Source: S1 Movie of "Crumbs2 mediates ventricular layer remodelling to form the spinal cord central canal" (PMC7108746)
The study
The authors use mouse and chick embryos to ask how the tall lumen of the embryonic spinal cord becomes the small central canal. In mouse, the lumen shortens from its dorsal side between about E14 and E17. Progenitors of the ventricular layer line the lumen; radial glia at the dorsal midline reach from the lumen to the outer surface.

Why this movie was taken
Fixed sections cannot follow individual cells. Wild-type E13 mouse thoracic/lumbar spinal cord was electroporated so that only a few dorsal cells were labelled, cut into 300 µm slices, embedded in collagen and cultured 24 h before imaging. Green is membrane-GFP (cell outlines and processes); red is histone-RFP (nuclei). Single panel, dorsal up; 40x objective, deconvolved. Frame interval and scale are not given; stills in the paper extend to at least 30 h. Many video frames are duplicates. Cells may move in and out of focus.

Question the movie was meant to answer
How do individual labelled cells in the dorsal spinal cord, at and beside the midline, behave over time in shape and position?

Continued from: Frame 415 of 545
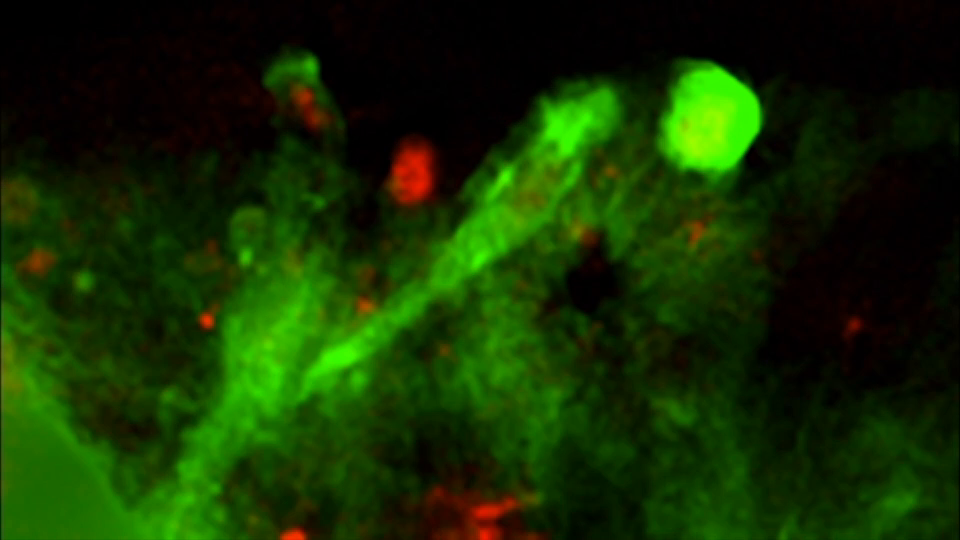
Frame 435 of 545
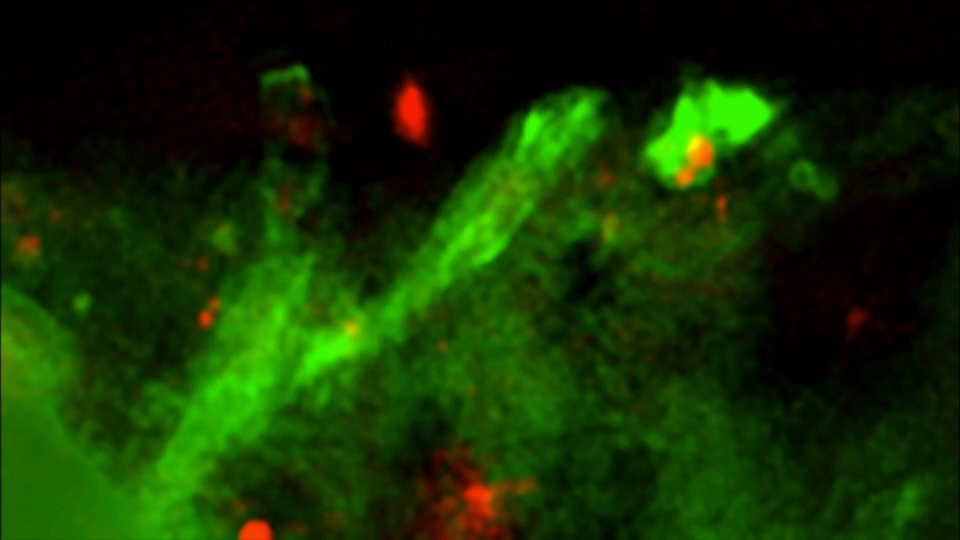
The outermost dorsolateral cell is now breaking up, so its compaction probably led to death rather than to a stable detached cell. The sphere first puts out a ventral point. Its histone-RFP then concentrates into a small, bright body as a ring of membrane-GFP appears laterally, like a shed bleb. Finally, and quickly, the soma splits into irregular lobes, with histone-RFP in two unequal, compact pieces at its ventral edge. Condensed chromatin and blebbing favour apoptosis over division. Its earlier process withdrawal may therefore have been part of dying, or detachment may have preceded death; slice stress could contribute. The small mobile histone-RFP body that had been moving dorsolaterally comes to lie just beneath this cell, as a recruited phagocyte might.

The club-shaped cell keeps its foot near the convergence point and its soma broadens around the nucleus, but its dorsal end shortens no further, so progressive loss of basal anchorage is not supported. The midline nucleus moves dorsally by about one nuclear diameter, mostly between frames 418 and 427, and narrows into a spindle while the slender cell's dorsal cap shifts slightly the other way, so drift cannot explain it. The slender cell's faint side outlines return, arguing against complete collapse.

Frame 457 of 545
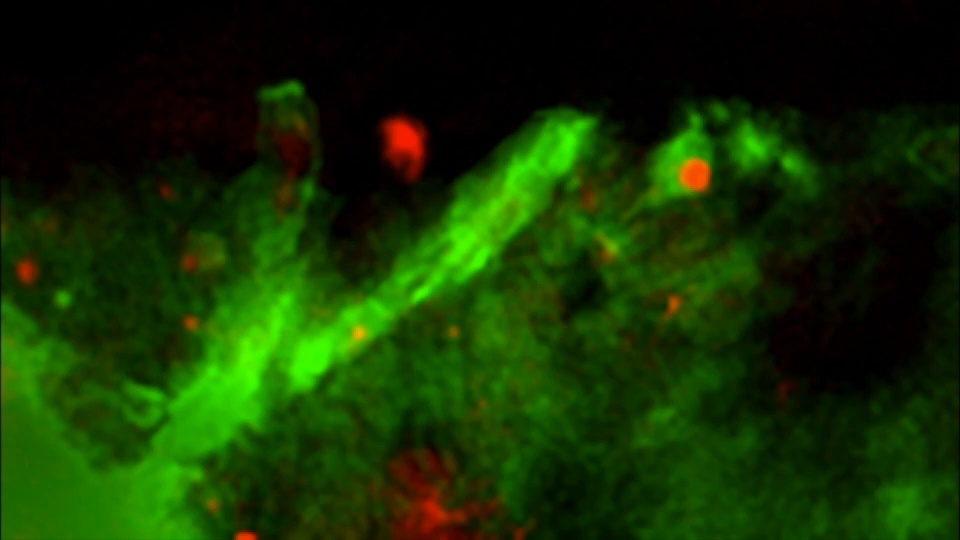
The outermost dorsolateral cell continues to die, now losing membrane as its nucleus becomes pyknotic. The two histone-RFP pieces soon appear as a single body, so they were probably parts of one condensing nucleus. That body then becomes smooth and round and shifts to the edge of the soma. Meanwhile the lateral membrane-GFP lobe separates, dims and breaks into small pieces, and the soma fades more gradually. This favours apoptotic shedding over division, since the lateral lobe holds no clear nucleus.

The club-shaped cell remains elongated, but its foot loses the pointed ventral tip that lay along the midline process and ends as a blunt, bright knob. The tip draws back a short way dorsally while the slender cell's cap moves slightly ventrally, so this is a small shortening from the apical side and not drift. The foot now ends far short of the extended midline process, which would fit an early loosening from the ventral side; its junction is unseen.

The slender cell's side outlines close around clearer histone-RFP, which supports focus loss over collapse; a membrane loop appears beside the lower part of the midline process, possibly a bleb or a neighbour's process. The midline nucleus moves gradually back ventrally, about twice as far as the shared drift, and loses its spindle shape, reversing its last dorsal excursion.

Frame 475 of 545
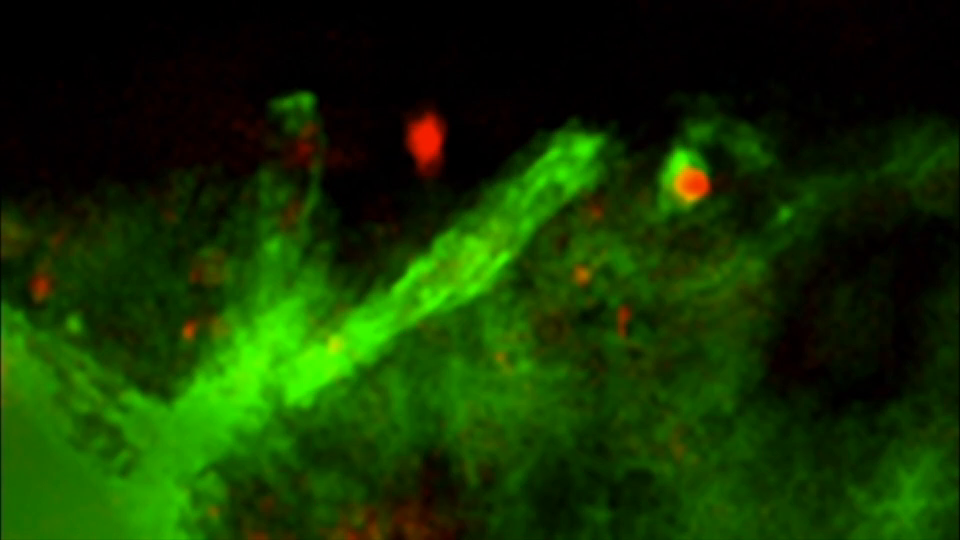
The club-shaped cell stays elongated and redistributes its contents without shortening further. Its soma bulges around the nucleus as the dorsal part pinches briefly into a membrane-rich bulb; this neck then smooths out, so it was not basal withdrawal. The blunt foot lies against the midline process until their membranes can no longer be told apart, which shows close contact but says nothing about the apical junction. A small histone-RFP speck stays at the edge of the foot and moves only slightly ventrally, about with the drift.

The outermost cell keeps dying. Its pyknotic nucleus stays a single compact body while the surrounding membrane-GFP shrinks to a partial rim and the shed lateral pieces drift off and fade, as apoptotic remnants would. Ventral to it, a small histone-RFP body moves dorsolaterally and briefly shows branched arms, which fits a phagocyte carrying labelled debris better than a free fragment.

The slender cell's side outlines fade again below a smaller dorsal cap, so focus loss or shrinkage is unresolved. The loop beside the lower midline process disappears early, making a stable structure unlikely. The midline nucleus regains a compact, dorsoventrally elongated shape and stays level as its neighbours drift ventrally, another small oscillation rather than net translocation.

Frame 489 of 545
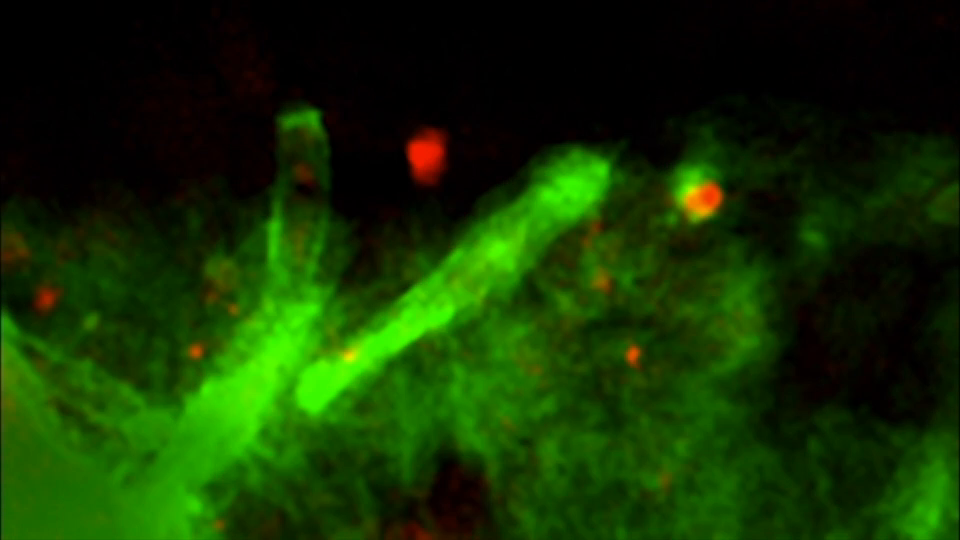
The club-shaped cell remodels around its foot, which separates visibly from the midline process. The stretch above the foot narrows progressively, membrane-GFP gathers into a rounded dorsal end, and the foot becomes a blunt knob with a narrow gap beside it. The histone-RFP speck keeps its place just above the knob, and the foot mostly follows the shared drift, so this is loss of lateral contact with little dorsal retraction. It could be a further step towards apical release. A small focus or tilt change could also reveal the gap, and the apical junction remains unseen.

The slender cell's two sides and dorsal cap sharpen around faint histone-RFP, so its recent fading was probably loss of focus, not shrinkage. The midline nucleus loses its ventral taper and rounds up without clear dorsoventral translocation beyond the drift. The dying outermost cell keeps one pyknotic nucleus with a small membrane remnant as its shed lateral pieces fade further.

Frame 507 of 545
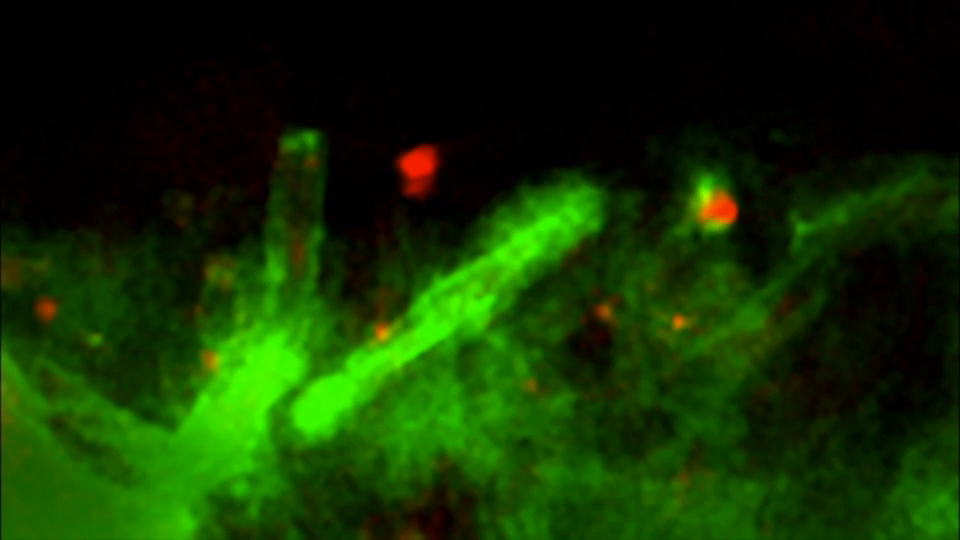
The club-shaped cell stays polarised, and its foot remains apart from the midline process without withdrawing dorsally. The gap persists and widens slightly, so a momentary focus change is less likely, yet the foot follows the shared ventral drift as a rounded knob. The narrow stretch above it briefly thins, then refills as the soma fills out further ventrally and the dorsal end loses membrane-GFP. Membrane is therefore shifting along the cell without either end retracting; the first thinning marks this stretch as a possible weak point, and the apical junction remains unseen.

The histone-RFP speck leaves the foot region and travels dorsally along the outside of the cell, against the drift. Another speck shifts dorsolaterally over the same time. Movement against the drift argues for active transport, consistent with unlabelled phagocytes.

The midline nucleus gains a dimmer ventral lobe and lags the drift slightly, without clear translocation. The outermost cell keeps its pyknotic nucleus. Lateral to it, membrane-GFP strands appear abruptly and become clearer, probably a neighbour's processes entering focus, although growth is possible.

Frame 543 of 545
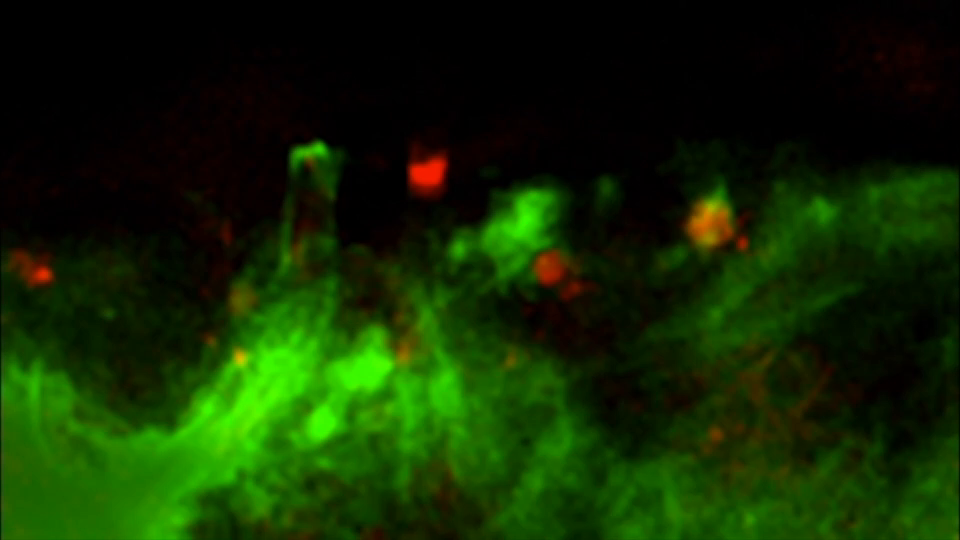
The club-shaped cell breaks in two, the movie's clearest separation of a soma from its ventral attachment site. Membrane-GFP first gathers in the dorsal soma while the waist beside the histone-RFP speck narrows to a thread. The thread breaks by frame 529, leaving a swollen foot beside the midline process. Newborn neurons in chick neural tube shed an apical tip by actomyosin-mediated abscission (PMC5653239), but this remnant is large and soon splits and dims. The soma then shrinks and becomes ragged as a compact, round histone-RFP body emerges at its edge. Apoptotic fragmentation therefore fits better, perhaps after delamination and possibly aided by slice stress; the apical junction was never visible.

The outermost cell's pyknotic nucleus dims and spreads, consistent with late degradation. A small histone-RFP body, briefly branched, travels dorsolaterally from the side of the club-shaped cell and comes to rest against this nucleus, so it is probably not a fragment of it. A phagocyte recruited to the remains would behave this way. Ventrolaterally, a larger branched histone-RFP structure comes into view, perhaps another such cell.

The slender cell keeps its dorsal cap and its place beside the midline. The midline nucleus loses its ventral lobe and becomes compact and angular without translocating.

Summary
The dorsal ventricular layer is an epithelium whose progenitors are held by apical contacts at the lumen and extend basal processes outward. For the lumen to shorten, such contacts must be lost or rearranged. Frame interval is unknown, so times are frame numbers; each image is shown for three frames. At frame 1 the labelled cells converge on a probable attachment site near the midline. The outermost dorsolateral cell rounds up by frame 85, then regains a ventral process from about 157 and a bipolar shape by 219. The cell beside the dense mass loses its ventral link between 247 and 285 and breaks up by 309. The outermost cell withdraws its ventral process from about 319 to 364, becomes a bright sphere by 415, and its chromatin condenses at 424–439. Between those two events (about 370–410) the midline process lengthens ventrally, or comes into view there, from the level of the club-shaped cell's foot to the dense mass. The club-shaped cell's foot shortens slightly and blunts by 457, loses lateral contact by 489, and its waist snaps by 529, after which its soma becomes ragged. The slender cell beside the midline keeps its place and dorsal cap, though its histone-RFP becomes compact bodies and its outline varies. Two midline nuclei overlap from 172; the bright one then moves back and forth but stays near the midline.

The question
Partly answered. Cells beside the midline behave individually and at different times: three elongated cells lose their ventral connection (247–285, 319–364 and 507–529), and their somata round or fragment. The midline process persists and appears to extend ventrally after the outermost cell withdraws, as known for roof-plate-derived radial glia, which stretch while keeping contact with the shrinking lumen (PMC8395932). This fits stepwise loss of cells beside a lengthening midline process rather than synchronous collapse, but lumen and junctions are unlabelled, so neither apical release nor the foot's contact is shown directly. The movie cannot separate delamination from death: compact histone-RFP and membrane shedding suggest all three cells may die. In fixed mouse spinal cords apoptotic cells were few from E12.5 to E18.5 (PMC6956438), so these deaths may owe much to slice culture or labelling. No division was established. Few cells, focus changes and drift limit generalisation.

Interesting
1. Process withdrawal precedes nuclear condensation in the outermost cell (319–364, then 424–439), and the midline process extends in between. Loss of attachment could trigger death, or retraction could be an early step of dying; the midline process might move into the freed space. The order is fairly clear, the cause is not. Image a ZO-1 or N-cadherin reporter with a caspase sensor, with and without caspase inhibition, and ask whether the midline foot still advances when neighbours cannot detach.

2. The club-shaped cell leaves a large ventral remnant when its waist snaps (by 529), after its foot had blunted and lost lateral contact. This could be abscission-like release or apoptotic fragmentation. I am confident of the separation, and favour fragmentation for the mechanism. Label junctions, actin and myosin, and test whether myosin inhibition prevents the break.

3. Small histone-RFP bodies travel dorsolaterally, some with branched arms, and reach the dying outermost cell twice (391–430 and 523–544). Star-shaped histone-RFP-bearing cells also appear in another slice of the same study (S2 Movie). Phagocytes, such as microglia, may carry debris and be recruited to dying cells. Confidence is moderate for movement and low for identity. Use a microglial reporter and a lysosomal dye, then deplete microglia and compare debris clearance.

